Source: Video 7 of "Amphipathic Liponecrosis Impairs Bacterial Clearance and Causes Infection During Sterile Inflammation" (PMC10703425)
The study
The authors use samples from patients with acute pancreatitis, rodent models and cultured macrophages to ask whether fatty acids not bound to albumin affect immune cells and their ability to clear bacteria.

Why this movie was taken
It is the untreated control of a live confocal phagocytosis assay; companion movies add linoleic acid, alone or followed by albumin. J774A.1 cells (a mouse macrophage line) are loaded with LysoTracker green (acidic compartments such as lysosomes) and given E. coli labelled with pHrodo Red, a dye that is dim at neutral pH and brighter in acidic surroundings. Colours lie over a grey transmitted-light image, in a single panel. The supplement's legend mentions an 8 min baseline before pHrodo E. coli and images every 2 min. The printed clock runs from 00:00 to 30:00, apparently min:s; with about 61 distinct frames this suggests 30 s steps, so the true interval is unsure (the figure legend calls the series 90 min). Scale bar 20 µm.

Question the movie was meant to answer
Does pHrodo Red signal change in untreated macrophages over time, and if so when and where relative to the LysoTracker signal?

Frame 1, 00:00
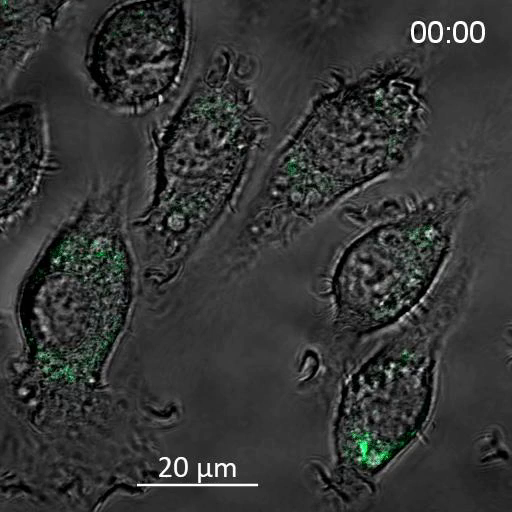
J774A.1 macrophages are professional phagocytes: actin-driven ruffles and filopodia catch a bacterium, the membrane closes round it, and the new phagosome is acidified by the proton-pumping V-ATPase as it matures and fuses with lysosomes, whose hydrolases digest the cargo. The two dyes follow this route. LysoTracker, a weak base, collects in compartments that are already acidic, while pHrodo on the E. coli brightens as its surroundings acidify, so a rising pHrodo signal would report bacteria reaching acidic phagosomes rather than mere attachment. These untreated cells set the normal pace against which the fatty acid effect is judged.

At this point the macrophages look healthy and adherent, with spread, often elongated bodies, fringed edges and thin ruffled skirts. Their acidic compartments are intact: LysoTracker lies in fine puncta through the cytoplasm, gathered beside the nucleus and toward the cell ends and largely absent from the nucleus. Loading varies, with one cell holding a dense cluster at one pole and others only faint puncta, probably reflecting differences in lysosome number, acidity or focal plane. A few round, clear vacuoles could be macropinosomes or older phagosomes. No convincing pHrodo signal is visible, which fits either a baseline before bacteria or bacteria not yet acidified.

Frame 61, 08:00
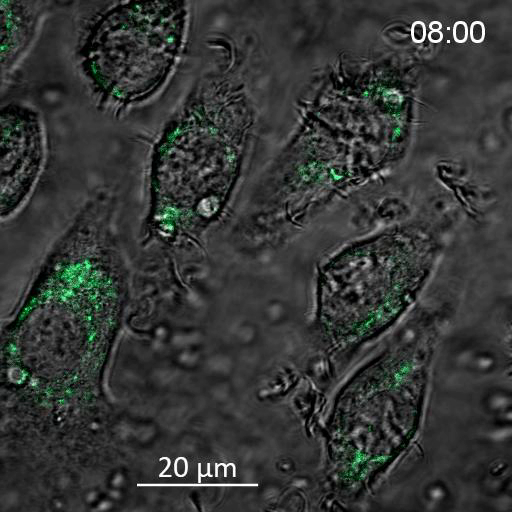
The macrophages spend this interval sampling their surroundings, and bacteria probably reach them only at its end. By 08:00 the medium holds many small, blurred particles, most likely the added E. coli above the focal plane, which fits the 8 min baseline. No convincing pHrodo signal accompanies them, as expected before engulfment and acidification.

Meanwhile the ruffles and curled membrane folds keep changing shape, a sign of active actin remodelling. LysoTracker brightens in most cells and its fine haze resolves into clusters beside the nucleus, most clearly in the large cell at the left, although the lowest cell's dense polar cluster weakens and spreads. Continued dye uptake and lysosomes moving along microtubules could explain this, with some contribution from focus. Round vacuoles a few micrometres wide become prominent next to LysoTracker clusters in three cells; with few bacteria around until now, macropinosomes approaching lysosomes are the likelier reading, though fusion is not resolved.

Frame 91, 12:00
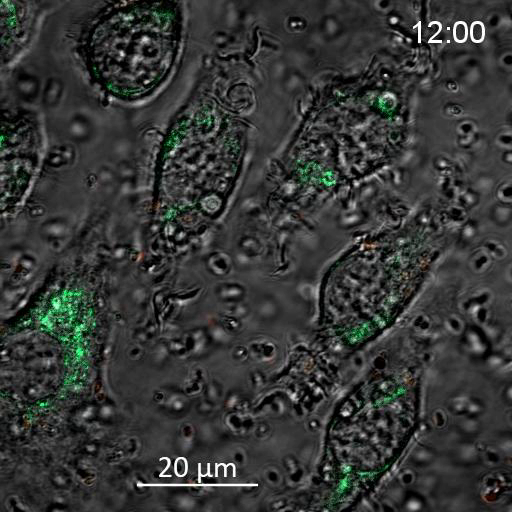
The macrophages now meet their prey: E. coli settle into the focal plane, sparse at 10:00 and crowded by 12:00, and begin to collect at ruffles and cell ends. This supports the earlier reading of the particles as added bacteria.

The first faint pHrodo signal appears with them, at 10:00 along the edge of the middle right-hand cell and by 12:00 at several other margins. Free bacteria and a clump away from the cells also show it, so much of it is probably the dye's weak fluorescence at neutral pH. Spots in that cell's flank could be early phagosomes, but bacteria lying on the surface would look similar.

LysoTracker stays mostly separate, with no clear overlap, as expected if lysosomes have not yet met the cargo. The large left cell shifts and its lysosomes gather on one side of the nucleus. The central cell's vacuole persists without LysoTracker filling it, while the upper right cell's vacuole has a compact LysoTracker patch against it, suggesting contact but not proving fusion.

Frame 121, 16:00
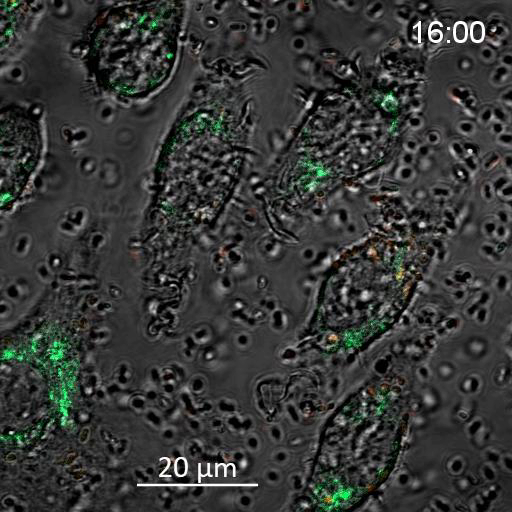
The macrophages appear to be moving from catching E. coli to taking them in and acidifying them. pHrodo strengthens mainly at cells while most of the now crowded free bacteria stay dim, which makes acidified phagosomes more likely than the dye's neutral-pH glow, although a few free clumps still show signal.

The middle right-hand cell leads: pHrodo spots gather along its upper edge from 14:00, and by 16:00 some overlap LysoTracker in its flank, with a bright spot beside the LysoTracker cluster at its opposite end. The lowest cell gains spots at its margins and one within its polar lysosome cluster. This is the first convincing overlap, consistent with phagosomes acidifying or meeting lysosomes, though stacking in depth could mimic it.

The large left cell keeps its lysosomes largely apart from the few weakly labelled bacteria over its edge, so uptake is uneven. LysoTracker now rims the upper right cell's vacuole, strengthening the case for lysosome docking or fusion. The central cell's vacuole takes on LysoTracker at 14:00, and by 16:00 a refractile cluster with faint signal from both dyes lies in its place; it may have met lysosomes and phagosomes, or simply moved aside. The cell's lower end extends ruffled membrane among bacteria.

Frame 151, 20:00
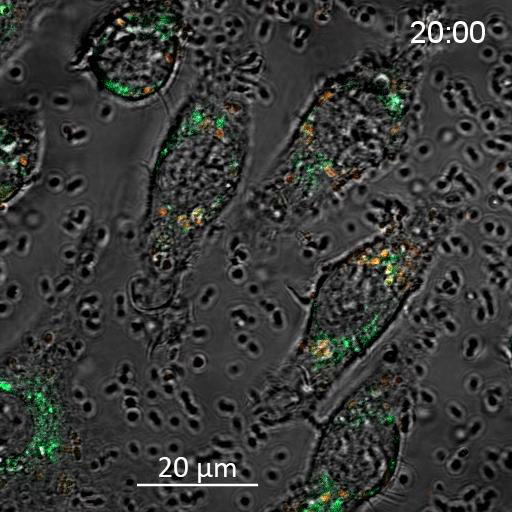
Phagosome acidification is now spreading from the lead cell to most of the macrophages. The central, upper right, round upper left and left-edge cells all gain pHrodo spots of roughly bacterial size inside their outlines, many beside LysoTracker clusters, while most free E. coli stay dim. This contrast strengthens the case for engulfed, acidifying cargo over neutral-pH glow. The middle right-hand cell remains ahead, with brighter spots overlapping LysoTracker in its upper flank and a second group at its opposite end. The central cell shows similar overlap at its lower pole, first in a round co-labelled body at 18:00 where its vacuole had been, then in several spots by 20:00, as expected if phagosomes acidify through V-ATPase and meet lysosomes. Fusion itself is not resolved.

Uptake continues: the central cell's lower end forms a broad, curved membrane fold, probably a ruffle or macropinocytic cup. The large left cell still lags, its lysosomes free of clear pHrodo. LysoTracker no longer rims the upper right cell's vacuole but sits beside it, so my earlier case for fusion there weakens toward transient docking.

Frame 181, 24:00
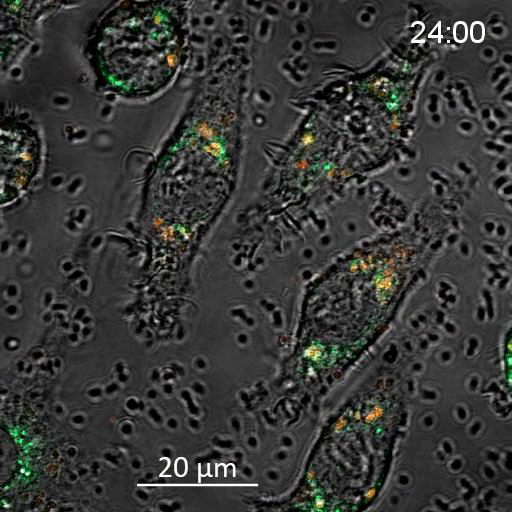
The macrophages now seem to be delivering acidifying cargo to their lysosomes, with pHrodo and LysoTracker moving from neighbours to overlap. In the central cell, pHrodo spots lie beside the upper LysoTracker cluster at 22:00, one of them ring-like, and by 24:00 a larger patch against the nucleus carries both signals. Inward transport along microtubules and phagosome-lysosome fusion would explain this, though tight clustering would look similar. The middle right-hand cell's lower group also overlaps more, and the lowest cell's upper end gains bright pHrodo among its lysosomes.

In the upper right cell, mixed signal now fills the vacuole's former position, which revives the case for fusion there if it is the same compartment. LysoTracker thins in its lower flank, perhaps through redistribution or focus.

Capture continues: the central cell's cup gives way to crumpled membrane by 22:00, new folds rise on its side, and the upper right cell puts out sharp ruffles. Free bacteria stay dim, and the large left cell still lags.

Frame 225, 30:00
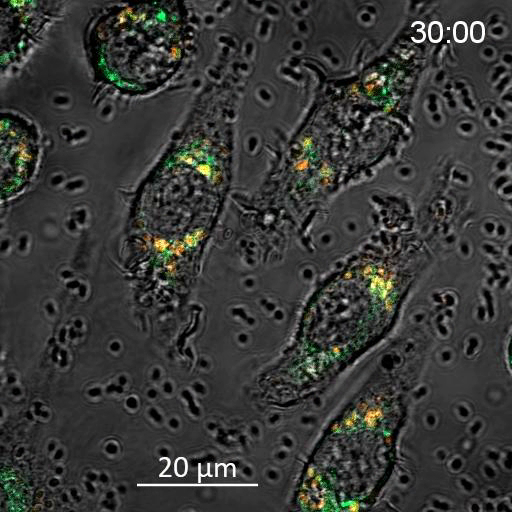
The macrophages are now concentrating acidified cargo in lysosome-rich regions beside the nucleus, as expected when phagosomes mature. In the central cell, scattered pHrodo spots below the nucleus strengthen by 28:00 and form an almost continuous arc by 30:00, much of it overlapping LysoTracker, as does the upper cluster. The upper right cell's flank spots brighten by 26:00, and the round upper left and lowest cells gain spots by the end. LysoTracker brightens in step, by roughly two-fifths in the cells that stay in view, as expected if the new phagosomes become acidic or gather lysosomes. V-ATPase acidification and phagosome-lysosome fusion probably drive this, though overlap alone cannot prove fusion or digestion.

Delivery is uneven: the middle right-hand cell's upper cluster keeps strong overlap, while its lower group loses most of its pHrodo, through movement or focus. The large left cell's body slides largely out of view, leaving a thin process, so its lag cannot be followed.

The central cell begins to crawl: its nucleus shifts about 3 µm toward its ruffled lower end, the likely front, while its upper end thins into a tail. The middle cell's lower end turns from spiky folds into a broad lobe. Since free E. coli remain dim, the untreated answer is clear: pHrodo rises inside macrophages and increasingly coincides with LysoTracker.

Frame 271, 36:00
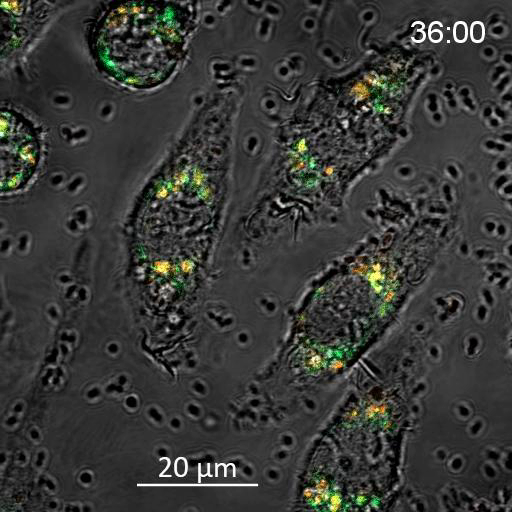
The macrophages seem to shift from gaining new pHrodo signal to sorting and clustering the acidified cargo they hold. In the central cell, the arc below the nucleus condenses by 32:00 into a few compact spots carrying both pHrodo and LysoTracker, which persist to 36:00, while the bright spot above the nucleus fades after 32:00 and leaves several smaller ones. Clustering and fusion of phagolysosomes could do this, with fission or focus explaining the fading.

In the middle right-hand cell, pHrodo returns among the lower lysosomes from 32:00, so its earlier disappearance was probably movement or focus rather than lost acidity. The left-edge cell gains overlapping spots by 36:00. The upper right cell keeps one pHrodo spot beside, not within, its lower LysoTracker cluster, so not all cargo has merged.

The central cell crawls while it processes cargo: its nucleus advances about 4 µm toward the ruffled lower end while bacteria stuck to the substrate stay put, and the cargo travels with it on both sides of the nucleus. Capture machinery stays active elsewhere: the upper right cell's rounded ruffles collapse into sharp folds by 36:00, and the middle cell's lobe flattens into a thin sheet among bacteria. Free E. coli remain dim.

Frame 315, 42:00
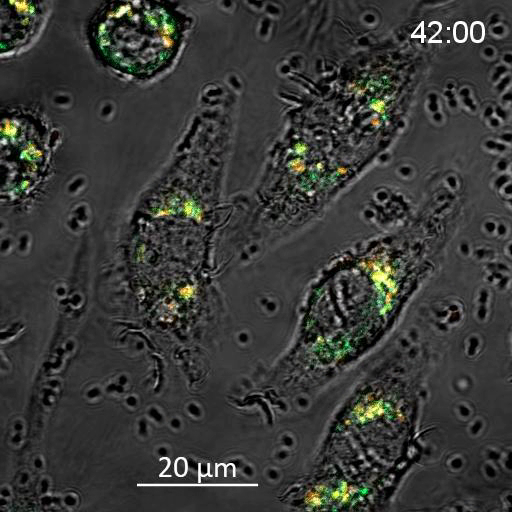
The macrophages continue merging acidified cargo with lysosomes rather than taking on much new pHrodo signal. The lowest cell shows this best: its upper group, mostly pHrodo at 36:00, carries both dyes by 38:00 and forms a compact co-labelled cap against the nucleus by 42:00, as expected if phagosomes fuse with or cluster tightly among lysosomes. The middle right-hand cell builds a similar co-labelled arc along its nucleus while its lower lysosomes again lose most pHrodo, so cargo may be moving between poles, though focus could contribute.

Maturation remains uneven. The central cell's paired lower spots reduce to one strong one, and the upper right cell's upper cluster weakens by 42:00 while its lower cluster gains co-labelled spots; two pHrodo spots there stay separate from LysoTracker. A clear round body about 4 µm wide appears beside one of them at 38:00 without either dye, possibly a macropinosome, or a nucleolus coming into focus.

The central cell's nucleus advances another 4 µm or so, and looping folds rise on its flank. The upper right cell's sharp folds spread into a thin lobe by 40:00, then partly withdraw. Nearby free E. coli stay dim.

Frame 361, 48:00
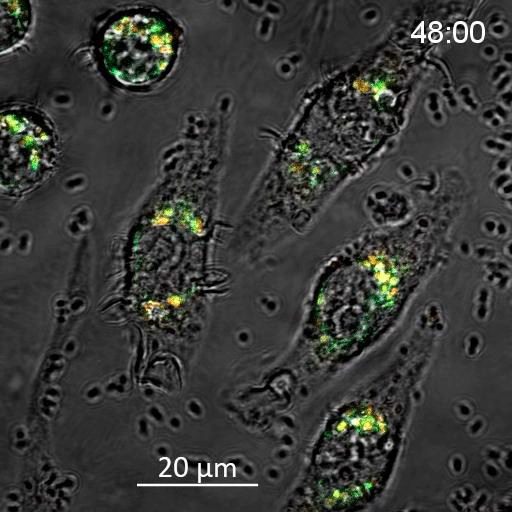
The macrophages are holding their acidified cargo in compact groups beside the nucleus and remodelling these groups, with little clear gain in total pHrodo. In the central cell, pHrodo below the nucleus strengthens into a partly ring-like patch at 46:00, beside the persistent co-labelled spot, and both sit close to the nucleus by 48:00. Cargo lining a swollen phagolysosome or a ring of small ones would both fit. The middle right-hand cell's arc and the lowest cell's cap keep both dyes but break into discrete spots, suggesting clustered compartments more than one fused organelle, though focus shifts slightly. The round upper left cell goes against the flat total and builds a stronger co-labelled patch.

In the upper right cell, a vacuole about 3 µm wide lies against LysoTracker from 44:00. A faint pHrodo spot sits at its rim at 44:00 but not at 46:00, while its interior stays clear of both dyes, so a macropinosome docking beside lysosomes is more likely than a cargo-filled phagosome.

Membrane sampling stays vigorous: the central cell's lower end raises looping folds that open into a broad cup by 48:00, while the middle cell's curled edge crumples and then expands. Nearby free E. coli stay dim.

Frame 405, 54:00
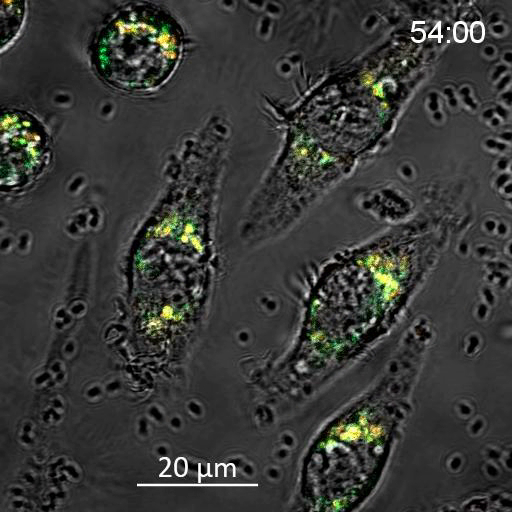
The macrophages continue to bring acidified cargo and lysosomes together while recycling the membrane they use for sampling. In the central cell, the ring-like pHrodo patch below the nucleus gains LysoTracker overlap by 50:00 and stays co-labelled beside the bright spot, while the upper cluster dims and then recovers with co-labelled spots by 54:00. The upper right cell's separate pHrodo spot also takes on LysoTracker by 54:00, suggesting late fusion or close docking, though overlap in depth remains possible. Its neighbouring vacuole still excludes both dyes, so that contact has not led to visible mixing.

The middle right-hand cell's lower ruffle curls into a folded cup at 50:00, then crumples and largely flattens by 54:00. A round, refractile body at its base comes to lie nearer the lower lysosomes without pHrodo, probably a new macropinosome moving inward. The central cell's cup and side folds collapse too, while spiky protrusions appear on both right-hand cells. Nearby free E. coli stay dim.

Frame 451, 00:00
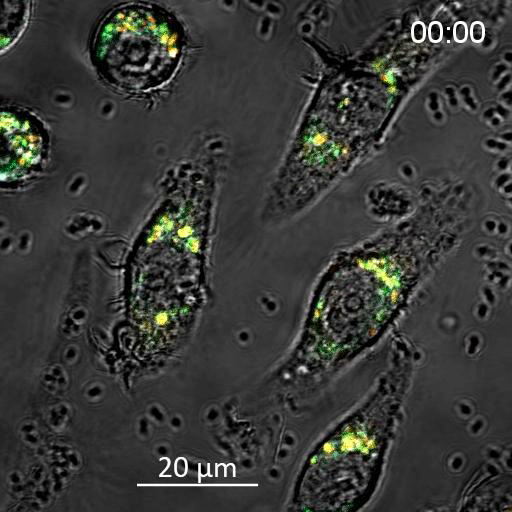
The macrophages are consolidating the cargo they have already acidified while their surfaces keep searching. (The clock has rolled over after 58:00, so this is about 60 min, and its 2 min steps match the stated interval.) In the central cell, the ring-like patch below the nucleus loses most of its pHrodo, leaving one strong co-labelled spot, while the upper cluster tightens into a few compact spots. Fusion or clustering of phagolysosomes would fit, though a slight focus change may contribute. Across the cells that stay in view pHrodo rises by only about a tenth.

The upper right cell draws in its lower tail, and a bright co-labelled spot develops in the lower lysosome cluster by 58:00. Other spots appear over the nucleus, probably in cytoplasm above it. Its vacuole disappears from view without visible filling, so its fate is unresolved.

That cell's spikes give way to sharp folds. The middle right-hand cell's end curls into a small cup at 56:00 that crumples by 58:00, as a very thin sheet spreads beyond it and by 60 min ruffles at its far edge among the bacteria. Its refractile bodies stay near the base of this sheet, weakening my inward-moving macropinosome reading. Nearby free E. coli remain dim.

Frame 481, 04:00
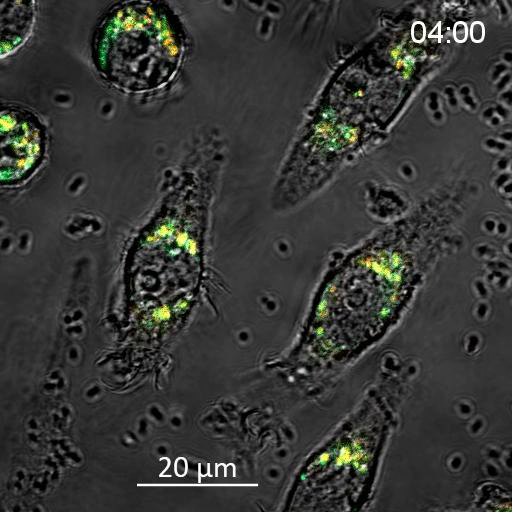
The macrophages keep regrouping cargo they have already acidified, now about 64 min in, with no clear overall gain in pHrodo. In the upper right cell, the bright co-labelled spot persists at 02:00, then gives way by 04:00 to smaller spots spread through the lower LysoTracker cluster. Fission of a phagolysosome, separation of clustered ones or a focus change could all do this. In the central cell, a second co-labelled group builds beside the strong spot below the nucleus. The middle right-hand cell's arc loosens while co-labelled spots appear along the opposite side of its nucleus, perhaps through microtubule transport.

Capture membrane keeps turning over. That middle cell's thin sheet reaches further out and ends in curled ruffles at 02:00. The central cell's lower folds spread into a ruffled lobe as spikes rise on its flank. The upper right cell's sharp folds smooth out, and its tail draws in as the whole cell creeps a few micrometres away from the central cell, its smooth tapered end trailing. Nearby free E. coli stay dim.

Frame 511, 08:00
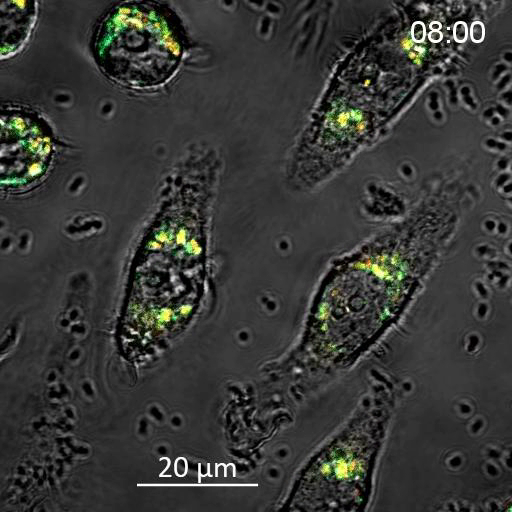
The macrophages keep their acidified cargo close to lysosomes, and the groups prove to be loosely held and reversible. In the upper right cell, the scattered lower spots regather by 06:00 and form a compact co-labelled patch by 08:00 (about 68 min). This weakens my earlier fission reading: clustering and separation of vesicles, probably by motors on microtubules, or movement through focus, fits better. The lowest cell's spots also draw into one tight patch. In the central cell, the second lower group becomes a discrete spot beside the strong one, and both persist, so mature phagolysosomes can stay acidic side by side without visibly merging.

The surface turns over faster. The central cell's ruffled lobe collapses into a tapered end by 06:00, and its flank spikes subside by 08:00. The middle right-hand cell's sheet crumples into dense folds, while the round upper left and left-edge cells put out new thin protrusions. Despite this sampling, total pHrodo shows no clear rise, and nearby free E. coli stay dim.

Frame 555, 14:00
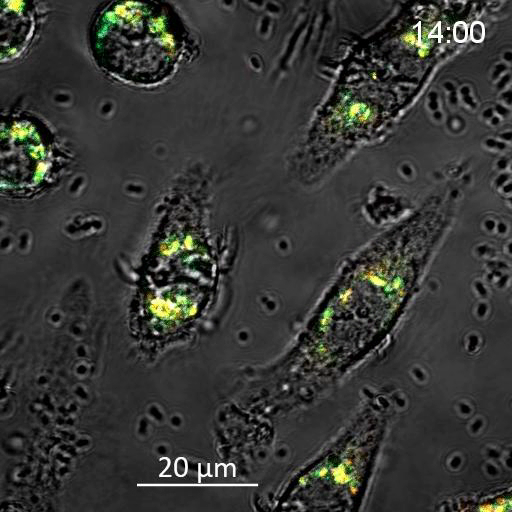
The macrophages keep reorganising acidified cargo as their shape changes, now about 74 min in. In the central cell, the two spots below the nucleus become a broad co-labelled patch by 10:00 as the tapered end draws in, and within it a ring-like body with a darker middle persists to 14:00, while the upper cluster shrinks to fewer spots. A swollen phagolysosome or a ring of small ones would both fit. Retraction pushing phagolysosomes together, or transport from one pole to the other, could explain the patch. Both dyes step up together at 10:00 in several cells at once, so gathering or focus fits better than fresh acidification. The upper right cell's patch stays compact, whereas the lowest cell's loosens into a row of spots and the middle right-hand cell's arc breaks into separate ones, in keeping with the 1–2 µm phagosomes that, in other J774 work, pause or reverse rather than settling at the nucleus (PMC5719076).

Actin-driven sampling surges: the left-edge cell extends long projections by 12:00 that crumple by 14:00, while the central and upper right cells raise flank folds that seem to continue over their upper surfaces. The middle cell's upper end narrows. Another macrophage edges into view at the lower right corner, already carrying strong co-labelled cargo with dim bacteria along its edge. Nearby free E. coli remain dim.

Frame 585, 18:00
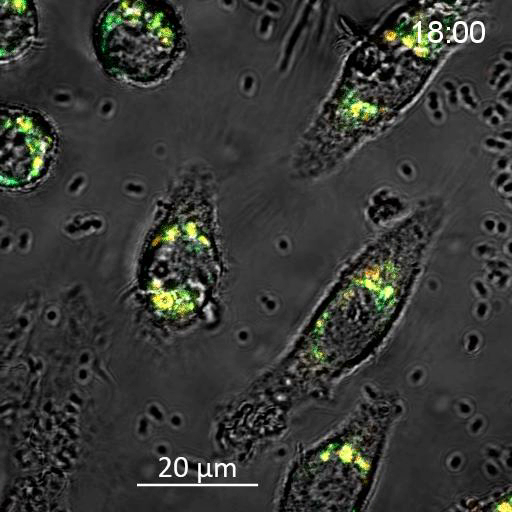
The macrophages damp down the sampling surge while keeping their acidified cargo beside the nucleus, now about 78 min in. The central cell loses its flank folds and shortens by 16:00, then raises one stubby protrusion, while the left-edge cell's crumpled projections subside, as expected when actin protrusions are disassembled. Sampling is not synchronised, however: the middle right-hand cell's lower end opens into curled cups at 16:00 that crumple into dense folds by 18:00, and a thin ruffled sheet, probably the large left cell's margin, spreads among bacteria without visible pHrodo.

The central cell's lower patch stays co-labelled and keeps its ring-like body, while its upper cluster regains several spots. This weakens my idea of transfer between poles; movement through focus could explain the upper cluster's earlier thinning. One rod-shaped spot at the edge of that cluster stays mostly pHrodo, probably a bacterium not yet joined to lysosomes. The middle right-hand cell's separate spots regather at the upper end of its nucleus, supporting reversible clustering. In the upper right cell, one mostly pHrodo spot appears beside the upper co-labelled group, so some cargo remains separate from LysoTracker. The round upper left cell loses pHrodo, through focus or reshaping. Free E. coli stay dim.

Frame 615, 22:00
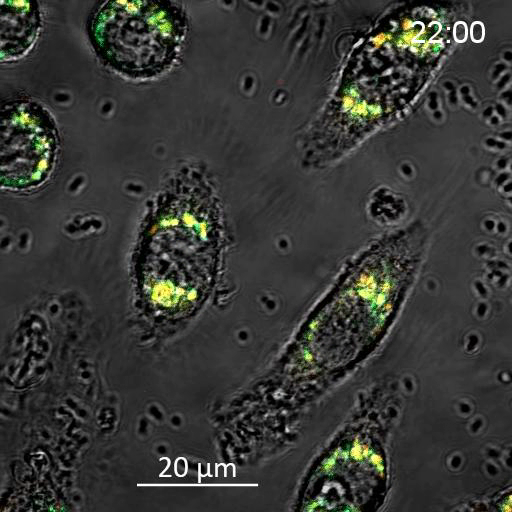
The macrophages hold their acidified cargo in lysosome-rich groups while rebuilding their sampling edges, now about 82 min in. The central cell lengthens again as its stubby protrusion thins into a rounded loop at 20:00 and crumples by 22:00. Its co-labelled groups persist at both ends of the nucleus, further weakening the idea of transfer between poles. The upper right cell changes most: its visible pHrodo grows by about a third as the upper group widens and the lower group tightens, with both dyes rising. Clustering, focus or cargo emerging from beneath the clock could explain this as well as further acidification. The round upper left and left-edge cells lose some pHrodo over the same minutes, so no common gain is under way. The lowest cell's cap spreads into an arc, and a refractile vacuole, probably a macropinosome, appears in its body without either dye filling it.

Actin remodelling continues: the middle right-hand cell's dense folds open into spikes at 20:00, then a broad ruffled lobe. The large left cell's sheet gains rounded folds, and LysoTracker puncta with faint pHrodo reappear near its base, supporting its identity and hinting at some uptake. Free E. coli stay dim.

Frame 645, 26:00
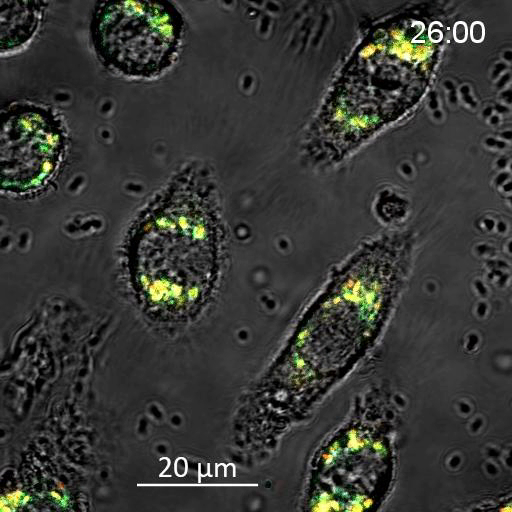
The macrophages keep acidified cargo with their lysosomes as sampling quietens in several cells, now about 86 min in. The most informative change is in the large left cell: strongly co-labelled groups appear at its base by 26:00, beneath the ruffled sheet. If the sheet and base belong to one cell, the early laggard has since engulfed and acidified bacteria, so its lag was a delay rather than a failure. Their sudden appearance probably reflects the cell body moving into view more than acidification within minutes.

The lowest cell likewise reveals a bright co-labelled patch at its opposite pole as it shifts, while its refractile vacuole persists at 24:00 and then disappears without visible filling. In the upper right cell, the upper group brightens in both dyes as the lower one weakens, through redistribution or focus.

The central cell loses its flank folds by 24:00 and its lower end rounds up, while the middle right-hand cell's lobe contracts. Free E. coli stay dim.

